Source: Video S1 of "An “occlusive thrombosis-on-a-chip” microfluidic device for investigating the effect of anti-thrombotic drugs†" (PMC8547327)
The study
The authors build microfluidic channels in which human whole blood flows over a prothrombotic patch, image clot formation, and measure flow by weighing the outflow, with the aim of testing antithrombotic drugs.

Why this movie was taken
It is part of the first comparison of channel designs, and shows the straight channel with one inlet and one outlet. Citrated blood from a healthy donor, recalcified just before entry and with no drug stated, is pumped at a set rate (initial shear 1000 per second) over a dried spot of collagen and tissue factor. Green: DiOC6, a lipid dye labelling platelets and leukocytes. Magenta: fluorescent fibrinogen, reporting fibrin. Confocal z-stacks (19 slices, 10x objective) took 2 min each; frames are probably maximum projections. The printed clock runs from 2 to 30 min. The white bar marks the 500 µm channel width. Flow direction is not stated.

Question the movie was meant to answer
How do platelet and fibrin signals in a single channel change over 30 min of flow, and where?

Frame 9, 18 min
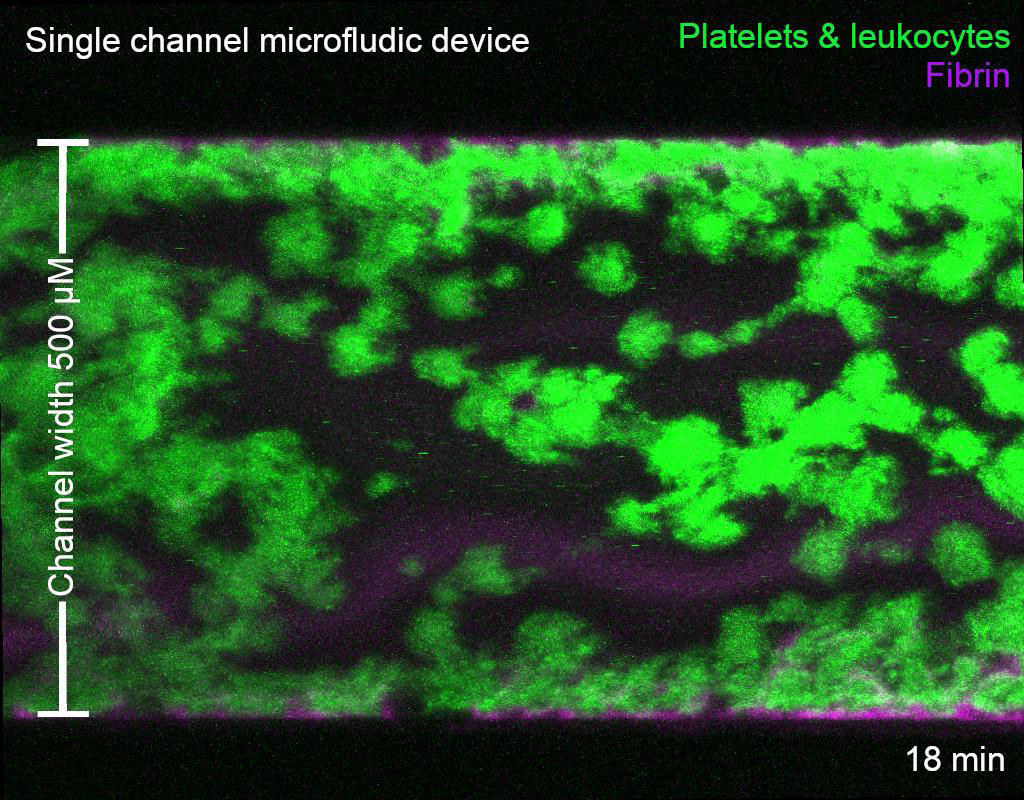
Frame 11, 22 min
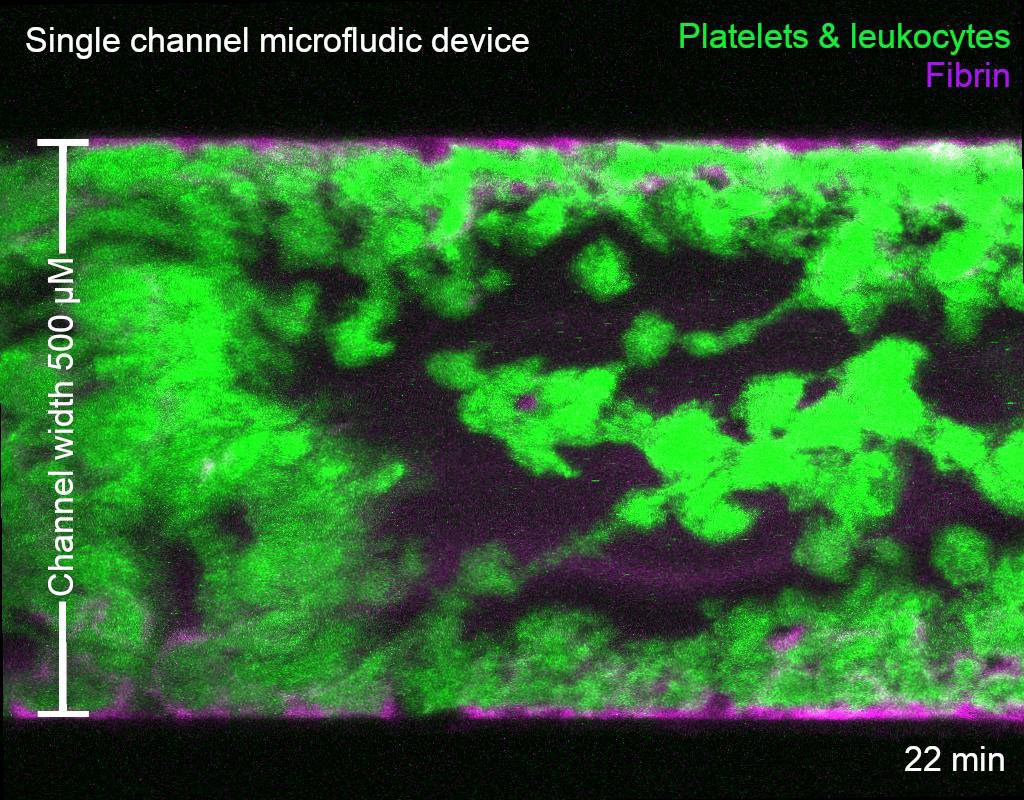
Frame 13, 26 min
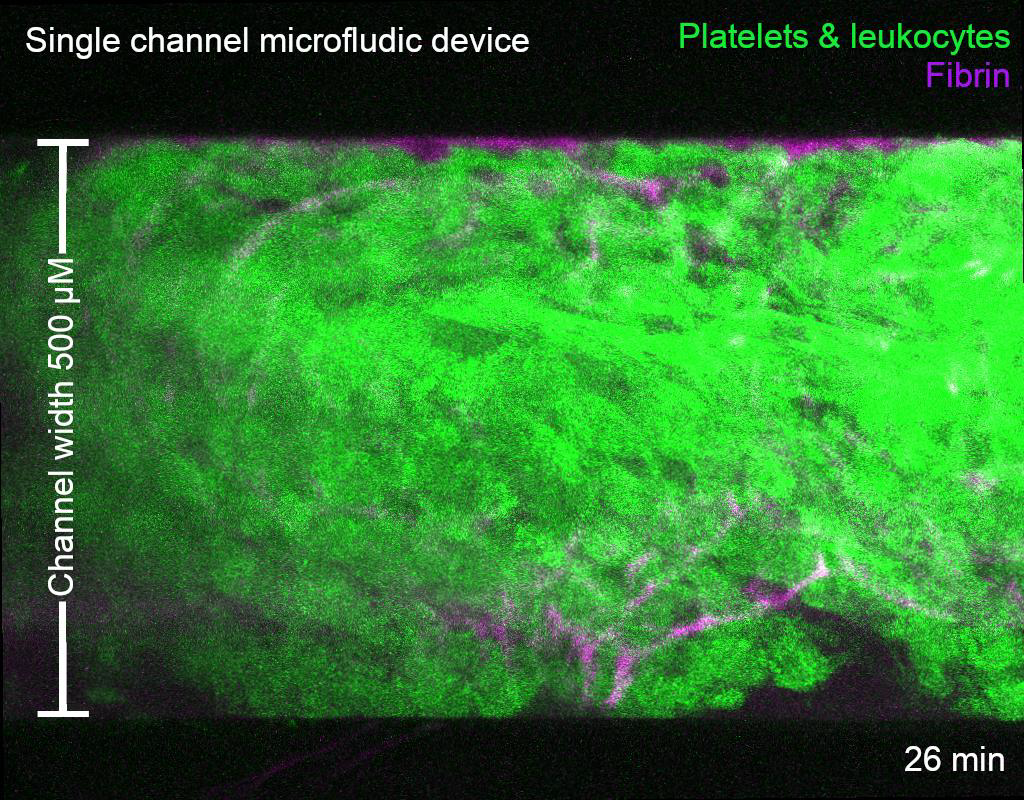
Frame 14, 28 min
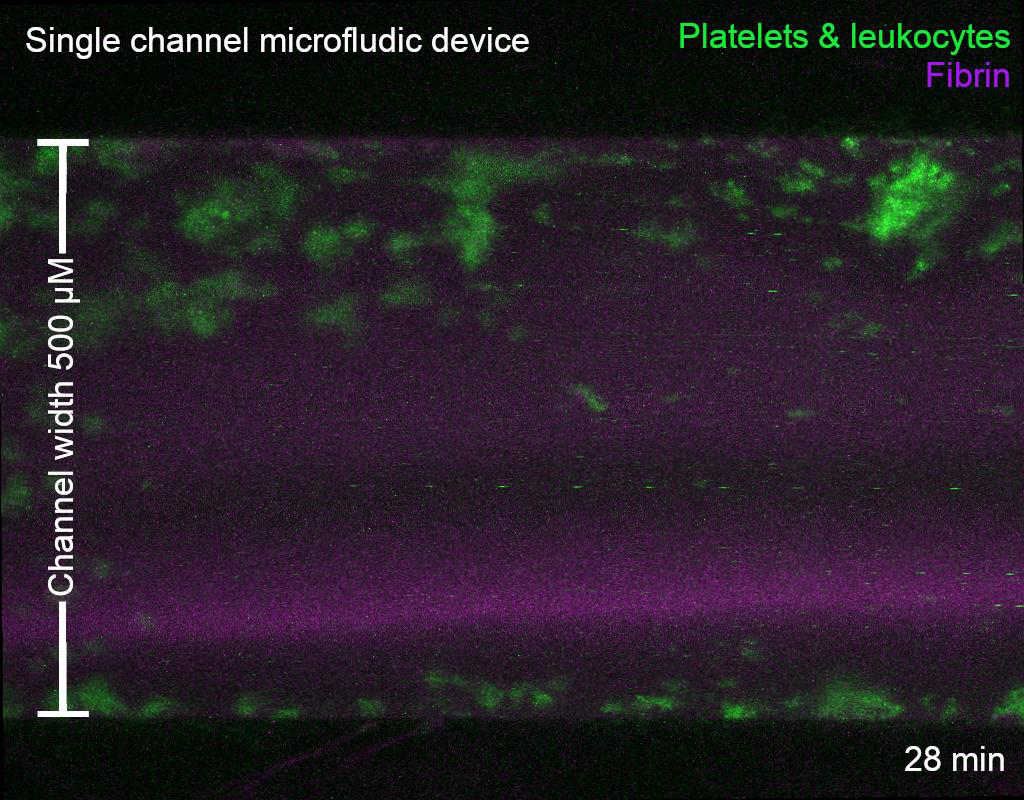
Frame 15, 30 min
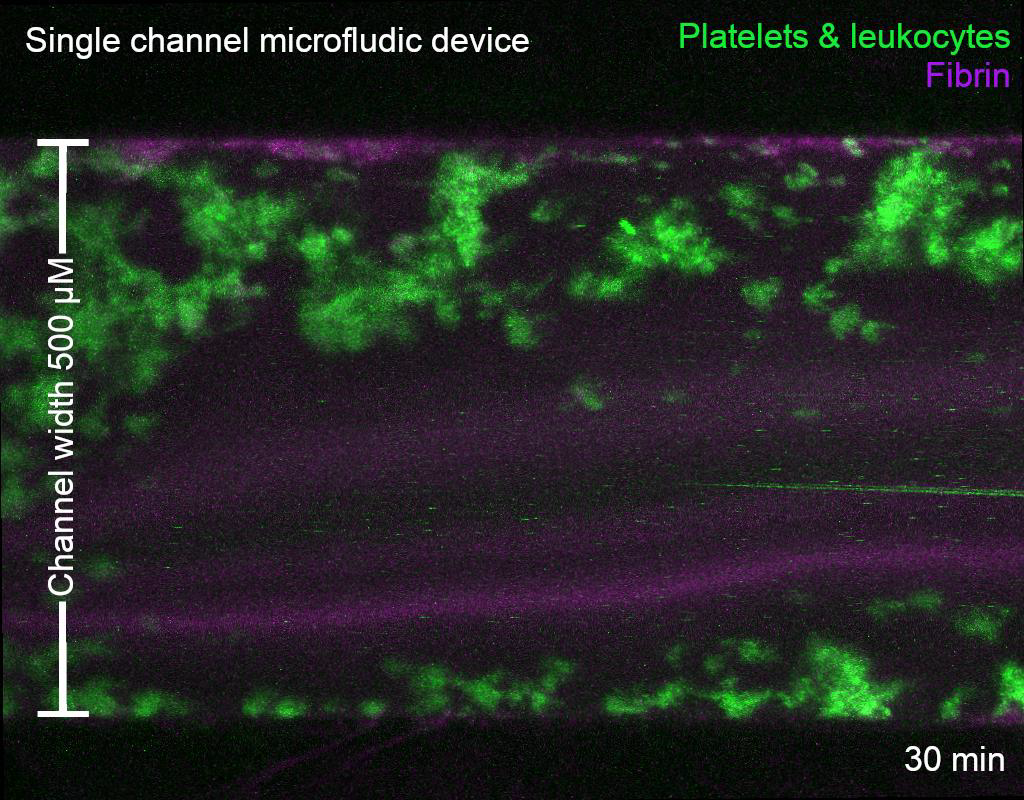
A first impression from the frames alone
The displaced clot is sharp enough to be nearly stationary, although the pump is set to a fixed rate. Frames: at 26 min platelets appear to fill almost the whole width, yet thin fibrin strands and fine streaks inside the mass are crisp, and passing-cell streaks are not evident. Established: a plug carried at the set flow would travel far beyond the field during one 2 min stack and would smear. Inference: the clot was creeping or briefly arrested, so most of the pumped volume was going elsewhere: stored by tubing or syringe compliance, percolating through the clot, passing above or below it, or leaking. Stored pressure released later could explain how the field emptied before 28 min. Ejection may therefore be a stick-then-release event set partly by the compliance of the rig.

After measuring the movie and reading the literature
A blocking clot stalls before it blows out
In one run, just before it was flushed away, the clot filling a pumped channel was almost motionless, and fluorescent fibrinogen had appeared outside the side wall, which suggests but does not prove that pressure was building behind the clot.

What cannot be tested comes first: this run's outflow, its single slices, the inlet pressure and the vacuum are not available. Everything below concerns one ejection in one movie.

At 26 min platelets fill almost the whole visible channel, and at 28 min they are nearly gone. The first reader argued that so sharp a mass cannot have been carried at pump speed. That holds. Within slices, the row-to-row shift allows at most about 0.5 px per row; with the published stack timing and flow rate, the mass moved at about 1% of the set mean speed or less. Sharpness between slices is weaker evidence: overlaid copies stepped by 2 px lose edge strength, but copies 20 px apart keep their red contrast, and only green argues against them. Slow creep therefore remains possible. The clot had been rearranged, because its interior no longer matches 24 min although the upper-wall fibrin stayed.

Where did the pumped blood go? One clue was missed. From 24 min, fibrinogen dye appears outside the lower wall; from 26 min it forms two oblique streaks that outlast the clot. The one pressure-relief movie shows none in the seven frames measured. Methods say the chip is held to the glass only by a vacuum in a surrounding chamber. Fluid forced under the wall is the natural reading, but a failing vacuum could also admit it without raised pressure.

Figure 1d, averaged over four donors, shows single-channel outflow falling late in the run and spiking near 27.5 min. That fits storage and release. Against a complete arrest, mean outflow stays near 60% of baseline, none of four single channels met the occlusion rule, cells still moved in the gap at 24 min, and a spike could partly reflect how clots and drops reach the balance. Bypass through a layer hidden by projection remains possible.

Little is new in principle. The authors state that fixed flow builds pressure until the thrombus is dislodged, and report unstable flow with embolism. A fixed-rate assay with a pressure sensor reads growth and breakdown as pressure rising and falling. What remains, in one run, is a bound on clot motion just before ejection and dye beyond the wall. That compliance helps set the ejection is plausible and untested. A bonded chip, stiff tubing, an inlet sensor and the original slices would decide it.

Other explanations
1. Set flow bypassing above, below or beside a nearly static clot. For: a maximum projection hides open layers; an open pocket lies at lower right in frame 13; flow was fast in the gap at 24 min; mean outflow stays near 60%. Against: mean outflow does fall at about this time. About 20%, and partial bypass is compatible with the best reading.
2. Pumped volume lost mainly by the leak. For: dye outside the wall at the right time. Against: the signal is faint, and leakage alone gives no outflow spike. About 10% as the main sink.
3. Percolation through the clot. For: authors saw red cells and leukocytes permeate clots in pressure-relief devices. It cannot by itself clear the lumen. Contributor at most.
4. Projection effect: the sharp mass was present or still for only some slices, or steps between slices are hidden. For: red contrast survives 20 px steps. Against: green does not, and the within-slice bound holds for any slice. About 15%.
5. Streaks as glow from wall fibrin or a display change. Against glow: streaks reach 20-80 px from the wall and persist after the bright lower-wall fibrin has gone. Still unexplained: a general green rise outside, 9.8 to about 12.5, from frame 13. The diffuse patch at 24 min lies nearer bright wall fibrin and is less secure than the streaks.
6. Loss of the clamped vacuum as the first event, with leak following and no pressure rise needed. Not excluded; no vacuum record.

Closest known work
Nearest: the source, PMC8547327 (opened): same ejection by pressure build-up and averaged outflow dips and spikes. Left as new, in one run: a bound on clot motion just before ejection, and dye outside the wall.
PMC3908954 (opened, passages; T-TAS): fixed-rate perfusion with an upstream sensor; thrombus formation and breakdown raise and lower pressure, occlusion set at 80 kPa; no clot-motion bound or wall leak in the passages read.
PMC3880267 (opened, passages): outflow weighed, detachment defined as flow resuming after occlusion; constant pressure head, not a pump.
PMC10673418 (listing only): PDMS compliance slows syringe-pump response; no clot.
PMC7596481 (listing only): occlusive clots under constant pressure.
The source's refs 35 and 41 on set-flow and pressure-relief assays were not found by the searches and not opened.

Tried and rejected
Repeated copies of one strand across slices: no secondary autocorrelation peak in frame 13, so no creep step measured. Channel swelling: fitted walls move only a few px, limited by fluorescence at the edges, so no pressure signal. Overspeed after ejection: dashes 74 px apart at 28 min against 40-54 in most early frames, but 70 in frame 4 and 76 in the other movie, so rejected. Dashes missing in frame 13: too little open area. Flow direction from clot shape: ambiguous; Fig. 1c gives left to right. Sharpness as a stand-alone test: weakened, because widely spaced copies keep red contrast.

